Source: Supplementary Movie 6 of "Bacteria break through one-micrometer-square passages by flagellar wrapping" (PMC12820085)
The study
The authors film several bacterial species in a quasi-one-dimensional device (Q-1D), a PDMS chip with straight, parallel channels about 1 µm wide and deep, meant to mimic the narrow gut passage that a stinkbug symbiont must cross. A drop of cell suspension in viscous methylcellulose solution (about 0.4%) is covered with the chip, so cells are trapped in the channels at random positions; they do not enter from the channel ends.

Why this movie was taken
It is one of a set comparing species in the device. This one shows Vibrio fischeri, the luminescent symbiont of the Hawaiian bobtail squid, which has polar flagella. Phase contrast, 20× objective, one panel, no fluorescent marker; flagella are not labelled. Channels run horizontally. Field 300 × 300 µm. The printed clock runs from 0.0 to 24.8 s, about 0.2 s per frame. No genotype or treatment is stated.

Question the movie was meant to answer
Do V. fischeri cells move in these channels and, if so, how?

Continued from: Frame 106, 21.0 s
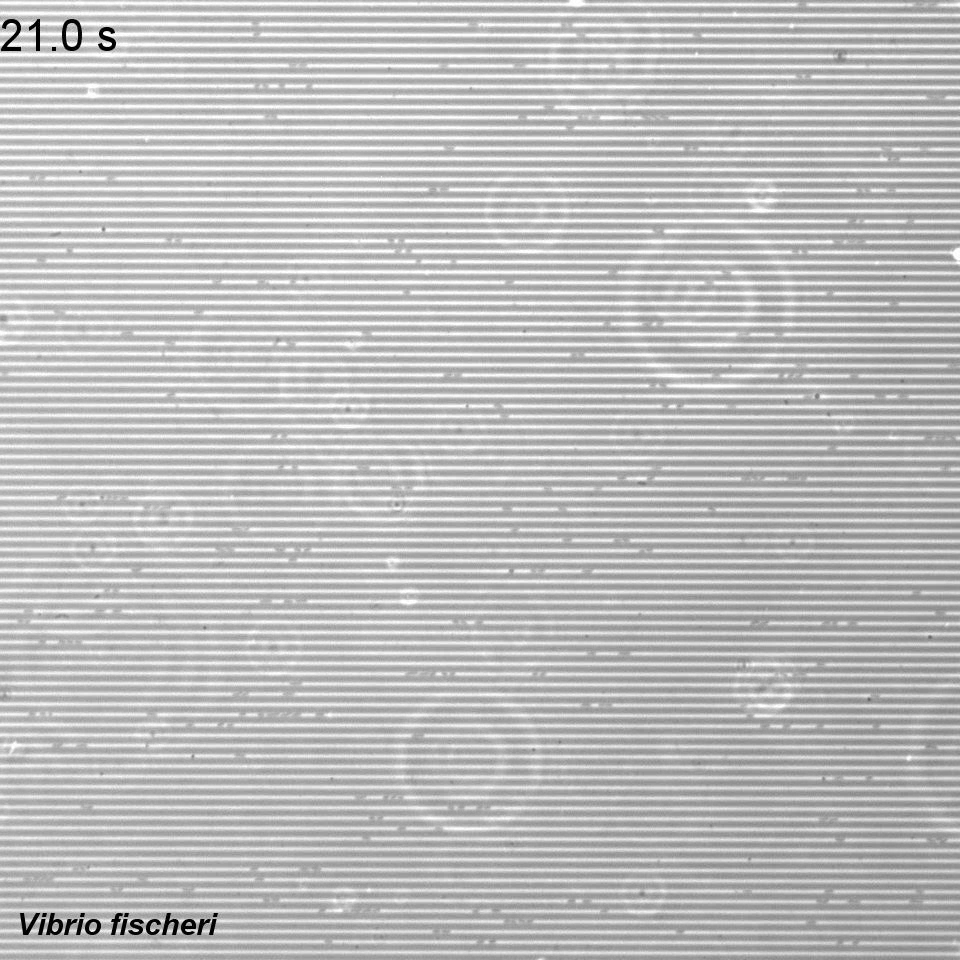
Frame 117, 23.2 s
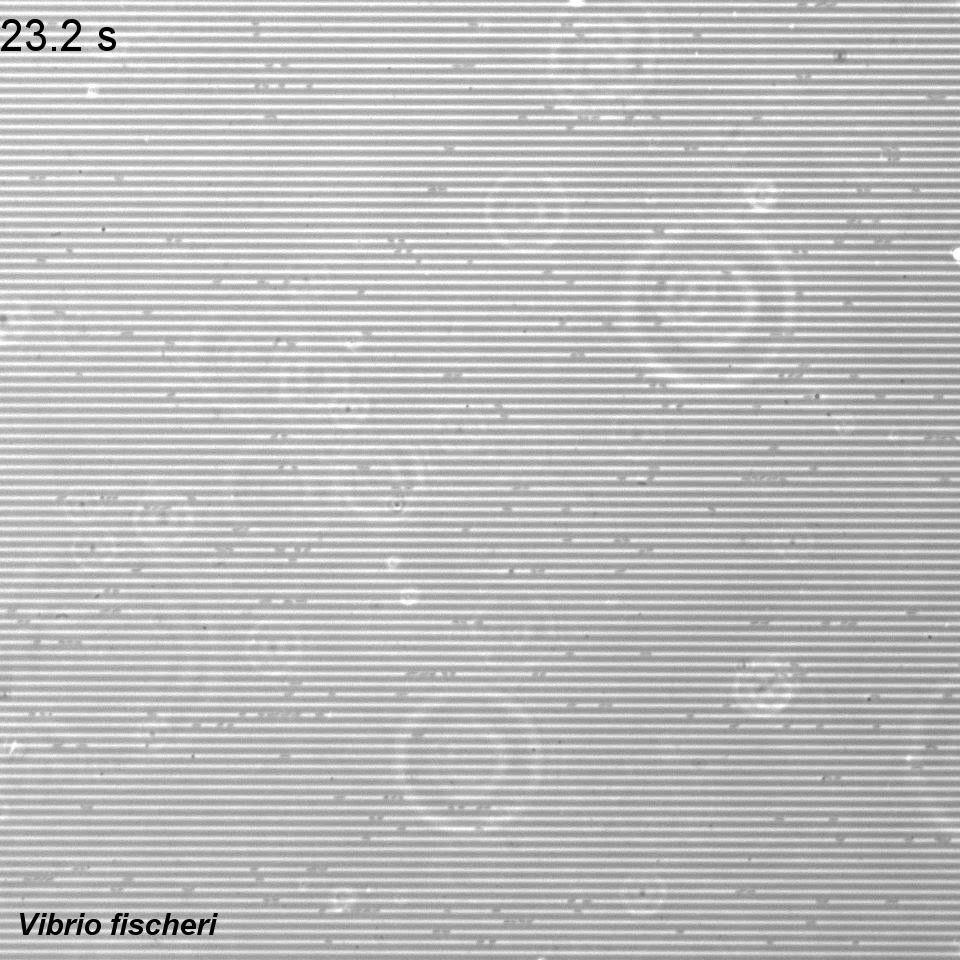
The two mobile V. fischeri cells of the right-side file come back one after the other. The inner one is against the fixed end by 21.6 s; the outer one stays some 10 µm out until about 22 s, then swims in, and the file is compact from 22.8 to 23.2 s. The roaming cell re-enters the field by 22.8 s. Each has now made several out-and-back trips on its own timing.

Near the top, two single swimmers run toward each other, meet at about 21.6 s and stay head to head for roughly 1.4 s. They stop only on contact, so their motors are probably stalled against each other until one changes direction.

Lower down, the cell that had been halted in open channel for about 6 s starts again at about 22.8 s, and continues the way it was going when it stopped. A jammed or dead cell would not resume so cleanly; a pause of its motors or a temporary hold on the wall would fit. The longest file remains immobile.

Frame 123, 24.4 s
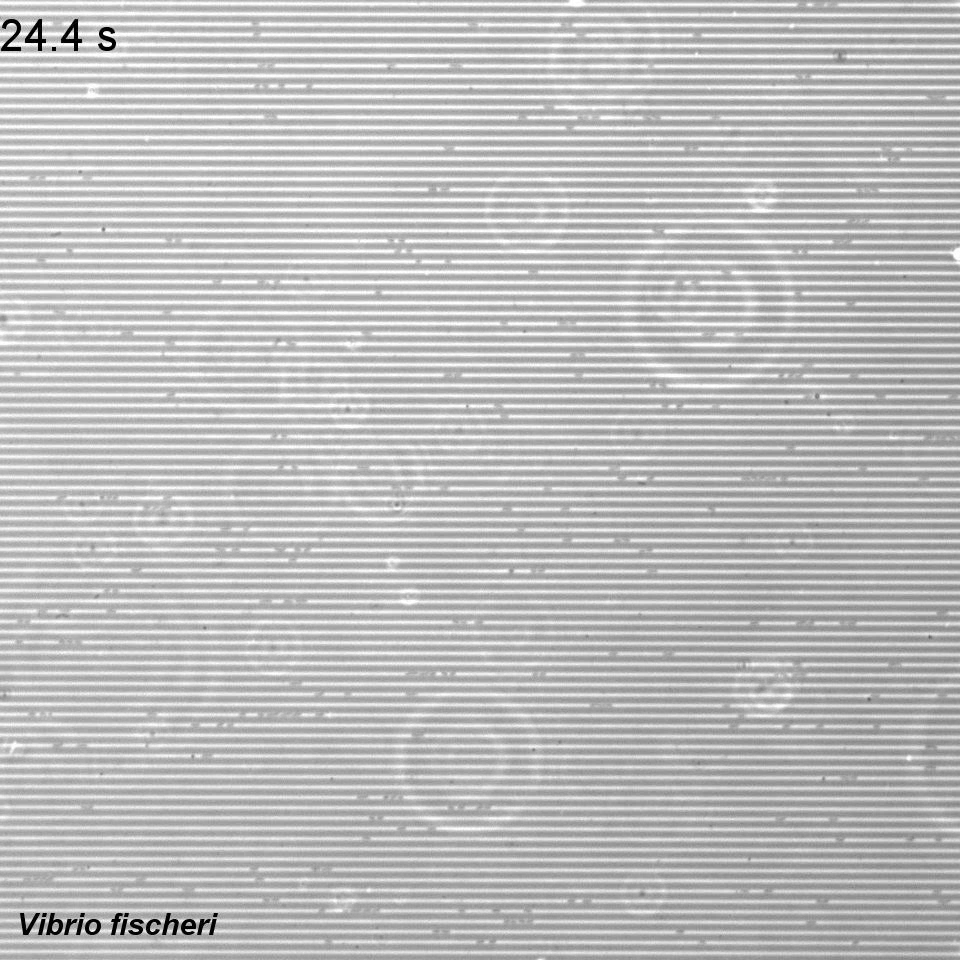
The V. fischeri swimmers that met near the top first slide together and then part. Both move about 14 µm in the same direction from 23.0 to 23.8 s, so one either turned or was pushed by the other; then one goes on while the other turns and is about 7 µm back by 24.2–24.4 s. A mobile cell can thus yield to a neighbour, unlike the fixed cells.

To the right of mid-field, a cell swims about 20 µm to a stationary pair, touches it at 24.0 s and is already several micrometres away at 24.4 s. Its stay is one or two tenths of a second, much shorter than many such rests, as expected if reversals come at irregular times. The cell that had restarted lower down turns at 23.8 s after about 15 µm.

The right-side file loosens by a few micrometres as its inner and outer mobile cells move separately. The longest file has never moved. V. fischeri therefore swims here in both directions and reverses often, while fixed cells set the limits of its travel. The flagellar mechanism remains unseen.

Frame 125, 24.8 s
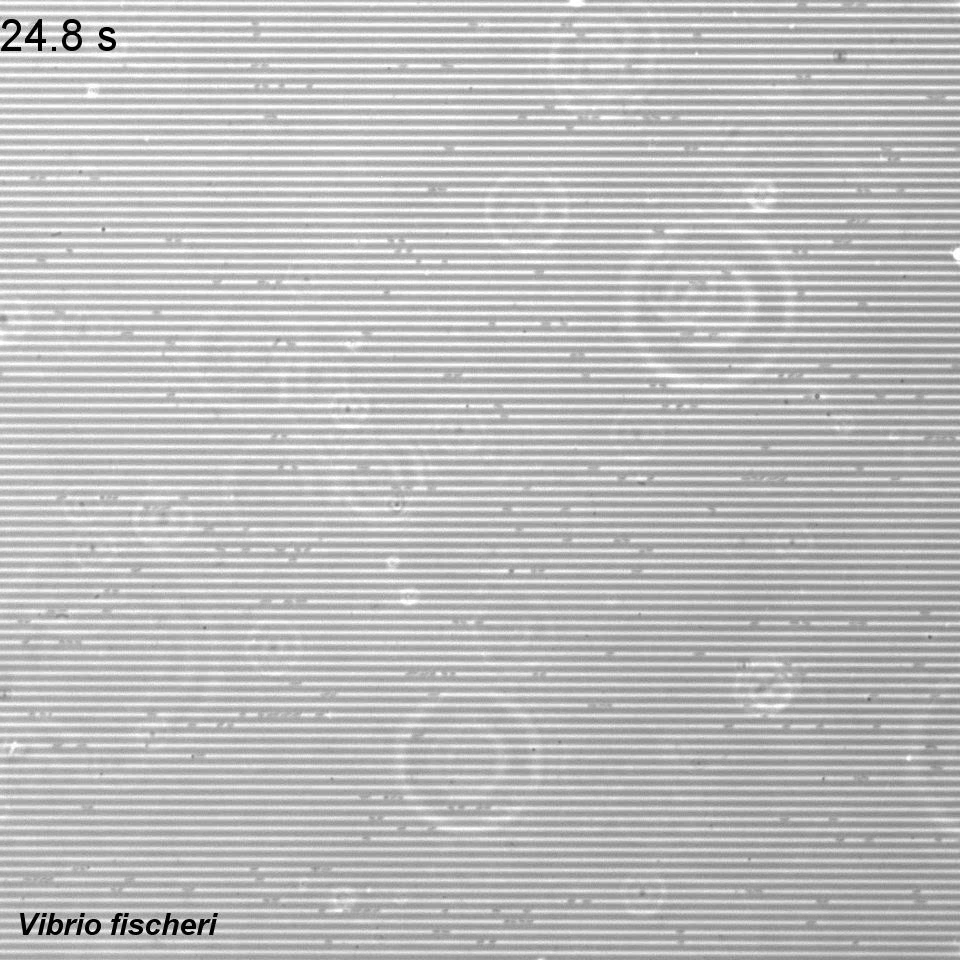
The V. fischeri swimmers keep running and reversing up to the last frame. The roaming cell beside the right-side file covers about 9 µm toward it in 0.4 s (near 22 µm/s), and the file itself is compact again. Several other cells turn within this short interval, so the behaviour has not faded over 24.8 s and the motors still have energy.

Near the top, the two cells that parted have both turned and are drawing together by 3–4 µm each, while the swimmer on the far side continues inward by about 7 µm. Movement from both sides cannot be flow.

The longest file ends where it began. The movie shows self-powered swimming both ways with frequent reversals by single cells, but neither how the flagella are arranged nor why most cells never move.

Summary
*Vibrio fischeri* swims with one polar tuft of 2–7 sheathed flagella (PMC3948606), driven by sodium motors (PMC6814793). In channels about as wide as the cell, about a third of the cells swim, and they shuttle: a cell runs, turns within a few tenths of a second and runs back, from the first second to the last. Runs typically last about 1 s and cover about 12 µm at about 12 µm/s (most between 4 and 23 µm/s, the fastest near 34 µm/s). Swimmers followed singly reverse roughly every 1.5–2 s, mostly with no neighbour touching them. About two-thirds of the cells sit still, nearly all for the whole movie. Swimmers do not get past them, but press against them and then back away. The right-side file shows all of this: its fixed end never moves, while a pair and a roaming third cell leave and return from 1.2 to 24.8 s, each on its own timing. Motor switching probably drives the turns, since the cell has little room to turn round, but the flagella are unseen.

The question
Yes, *V. fischeri* moves in these channels, and it does so by back-and-forth swimming. Single cells can be followed through many reversals, for example the swimmer just above the right-side file, which turns at 0.8 and 3.6 s after runs of 11 and 41 µm, and the roaming cell, which turns at 6.6, 7.2 and 7.7 s. Opposite movement within one channel (9.0–9.6, 14.4 and 19–21 s) excludes shared flow. Frequent reversal lets cells leave dead ends, but much of the distance swum is cancelled. Most swimmers have similar speeds in their two directions. Whether the flagella push, pull or wrap the body cannot be seen; a push–pull pattern had not been confirmed for tufted vibrios when reviewed (PMC6814793), and a polar tuft in *Pseudomonas putida* can do all three (PMC5711944).

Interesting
First, blocked cells may not sense the block. At ten stationary obstacles swimmers rested for 0.2–2.4 s, typically about 0.8 s, close to the length of a free run. This is what motors switching at their usual rate would give; I am fairly confident of the times, less of the cause. A non-switching *V. fischeri* mutant (such as *cheY*) in the same channels would test it. In the paper's companion movie of a *Caballeronia insecticola* Δ*cheA* mutant no cell visibly travels, which fits a need for switching, but it is another species and those cells could be still for other reasons.

Second, a few cells truly pause in open channel, such as one left of centre at 11.0–12.6 s and one lower down at 16.4–22.8 s that then resumed. The pauses are clear, their cause is not. Labelled flagella, and mapping whether different cells stop at the same sites, would separate a motor pause from a tight or sticky wall.

Third, most cells never move, and one near the left edge began only after more than 10 s beside an immobile file. They may be adhering, wedged or without working flagella. Flagellar and membrane-potential dyes, wider channels and a non-flagellated control would help distinguish these.

